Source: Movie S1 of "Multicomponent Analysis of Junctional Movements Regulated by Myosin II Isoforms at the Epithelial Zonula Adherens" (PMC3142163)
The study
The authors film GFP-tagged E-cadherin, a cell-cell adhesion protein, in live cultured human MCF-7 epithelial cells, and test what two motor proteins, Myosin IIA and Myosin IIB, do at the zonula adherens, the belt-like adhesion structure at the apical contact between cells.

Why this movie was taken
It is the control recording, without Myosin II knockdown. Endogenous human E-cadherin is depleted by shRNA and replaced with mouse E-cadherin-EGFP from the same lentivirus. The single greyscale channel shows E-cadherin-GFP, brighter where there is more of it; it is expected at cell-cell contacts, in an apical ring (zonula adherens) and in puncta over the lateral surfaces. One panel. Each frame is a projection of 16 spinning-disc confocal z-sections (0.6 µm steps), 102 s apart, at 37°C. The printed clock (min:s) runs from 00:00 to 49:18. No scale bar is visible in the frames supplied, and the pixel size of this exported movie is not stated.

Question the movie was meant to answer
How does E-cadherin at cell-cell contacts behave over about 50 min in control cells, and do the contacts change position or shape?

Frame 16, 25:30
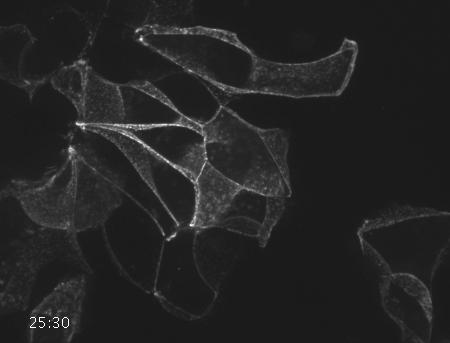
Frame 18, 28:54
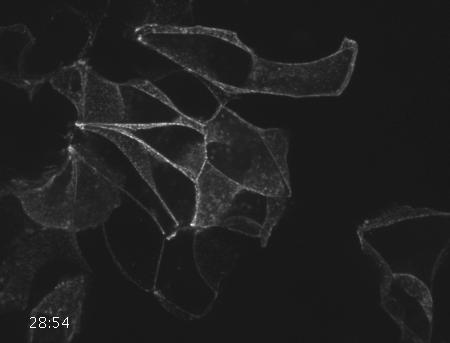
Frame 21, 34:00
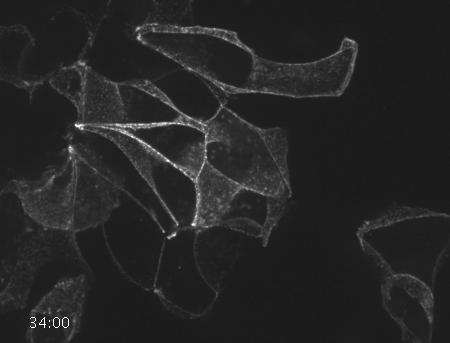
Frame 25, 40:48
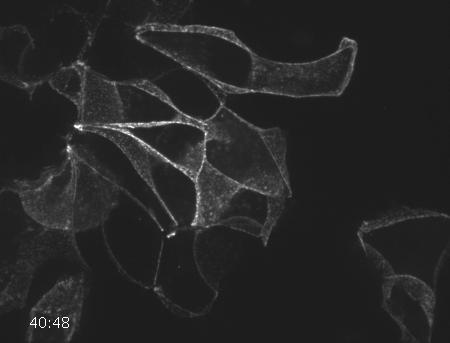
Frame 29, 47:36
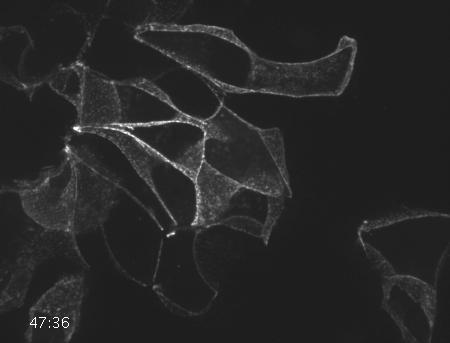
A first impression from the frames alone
Converging vertices condense into compact E-cadherin knobs as they approach. Frames: at the start the central-left vertex is a loose cluster with a short tail, and the fan vertex is a diffuse tuft. Late in the movie both are compact spots, and the central-left one is among the brightest structures in the island. This looks like a change relative to the junctions attached to them, so the global brightness swings do not easily explain it. Established knowledge: load-bearing adherens junctions can recruit and cluster cadherin, and vertices concentrate cortical force. Inference: cadherin may gather at the two points that bear the pull closing the gap, or existing membrane may be gathered up as the contacts shorten. The notes describe the movement but not this local concentration.

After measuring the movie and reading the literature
Adhesion protein bunches at a moving cell corner
At two approaching cell corners the adhesion protein E-cadherin becomes more compact; at one of them it also becomes clearly brighter while the neighbouring stretch of contact dims, which looks more like local gathering than new protein arriving, although one movie cannot prove that.

What cannot be tested comes first: there is no membrane marker, no z-stack, no FRAP and no force readout, and no other movie holds a matched approaching pair. So what follows describes two vertices in one control movie of MCF-7 cells with E-cadherin-GFP; cause is untested.

Both named vertices (2 of 2) become more compact. Only one (1 of 2), the central-left vertex, clearly brightens against every reference contact, by 1.59, 1.94 and 1.89 fold. Among 7 usable vertex sites in the field it is the only one to do so above 1.3 fold; others fade or change little. Two separate spots there draw together and become one peak by frame 18. Most of the change is over by frame 20, before any clipping there, so the reader's window, frames 16-30, is late. Frame brightness appears rescaled, so only within-frame ratios are used.

The sums favour gathering over recruitment, but not cleanly. In the first 25 pixels from the tip the sum goes 105.7 to 102.9 against the near-horizontal contact, yet rises 13-15% against two others. The tip gains (34-58%) while the adjoining bins lose nearly half. A small disc on the knob changes by 1.02, 1.26 or 1.20 fold. Thus a modest net gain is not excluded.

At the fan vertex the peak changes by 1.08, 1.33 or 1.25 fold depending on reference, and its local sum falls to 0.72-0.86: it tightens mainly because its diffuse surroundings fade. My earlier statement that its peak is flat held for one reference only.

The vertices do approach (38.8 to 22.4 pixels), but frame-to-frame changes in brightness and separation are unrelated (r = -0.10), a weak test on an interpolated track. Height change is a serious rival: in single-section Movie S2 contact ends near this vertex fade from the plane late. In the Myosin IIB knockdown movie one vertex spot also brightens, which argues against tying the effect to Myosin IIB-driven movement.

All source figures were viewed. The paper mentions lateral motion of E-cadherin concentrations but no vertex intensity is plotted, and its crop excludes these vertices. The nearest opened paper, PMC6037471, already reports vertex E-cadherin enrichment with contraction in Drosophila. I rate this an ordinary single example of a known kind: local gathering (0.55), height change (0.25), net recruitment (0.15), artefact alone (0.05).

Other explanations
1. Height change: membrane or contact tilting or stacking in z. For: projection; in S2 contact ends nearest A fade from the fixed plane late. Against: puncta merge in xy. Not excluded. 0.25 as main cause.
2. Net recruitment of cadherin to a loaded vertex. For: peak x1.6-1.9 at A; knob 6-px sum x1.20-1.26 with two references. Against: x1.02 with the third, depletion next door, B's sums fall, 5 of 7 usable sites do not brighten against the near-horizontal contact by more than 5%, no step-by-step link with approach. 0.15.
3. Scaling, saturation, bleaching or focus alone. For: rescaled frames, some edges sharpen. Against: within-frame ratios, no clipping at A to frame 20, opposite trends at other vertices. 0.05.

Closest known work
PMC6037471 (opened, passages) is nearest: in Drosophila germband, vertex E-cadherin and Myosin II cycle through enrichment as cells contract, with a membrane control. Same: vertex cadherin enrichment during contraction. Left as new here: only a slow, one-way example at 1 vertex in human MCF-7 cells with depletion of the adjoining contact.
PMC6258672 (opened, passages): medial load raises and shear lowers junctional E-cadherin in Drosophila; vertices excluded from its density measure.
PMC3142163 (source, opened): lateral motion mentioned, not measured.
PMC6291457, PMC3817131, PMC9209458: search openings only, not opened.

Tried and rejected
Raw brightness (frames look rescaled). One reference contact alone: the answer for net gain at A and peak gain at B changes with reference, so all three are reported. One disc at A (mixes in attached junctions), replaced by bins. Peak-separation correlation (shared trend only). S2-S4 as repeats (crop or no matched pair). The 'lower knob' site in a check (tracker jumped between structures). Image registration gave different shifts by region, so no single drift correction was applied.

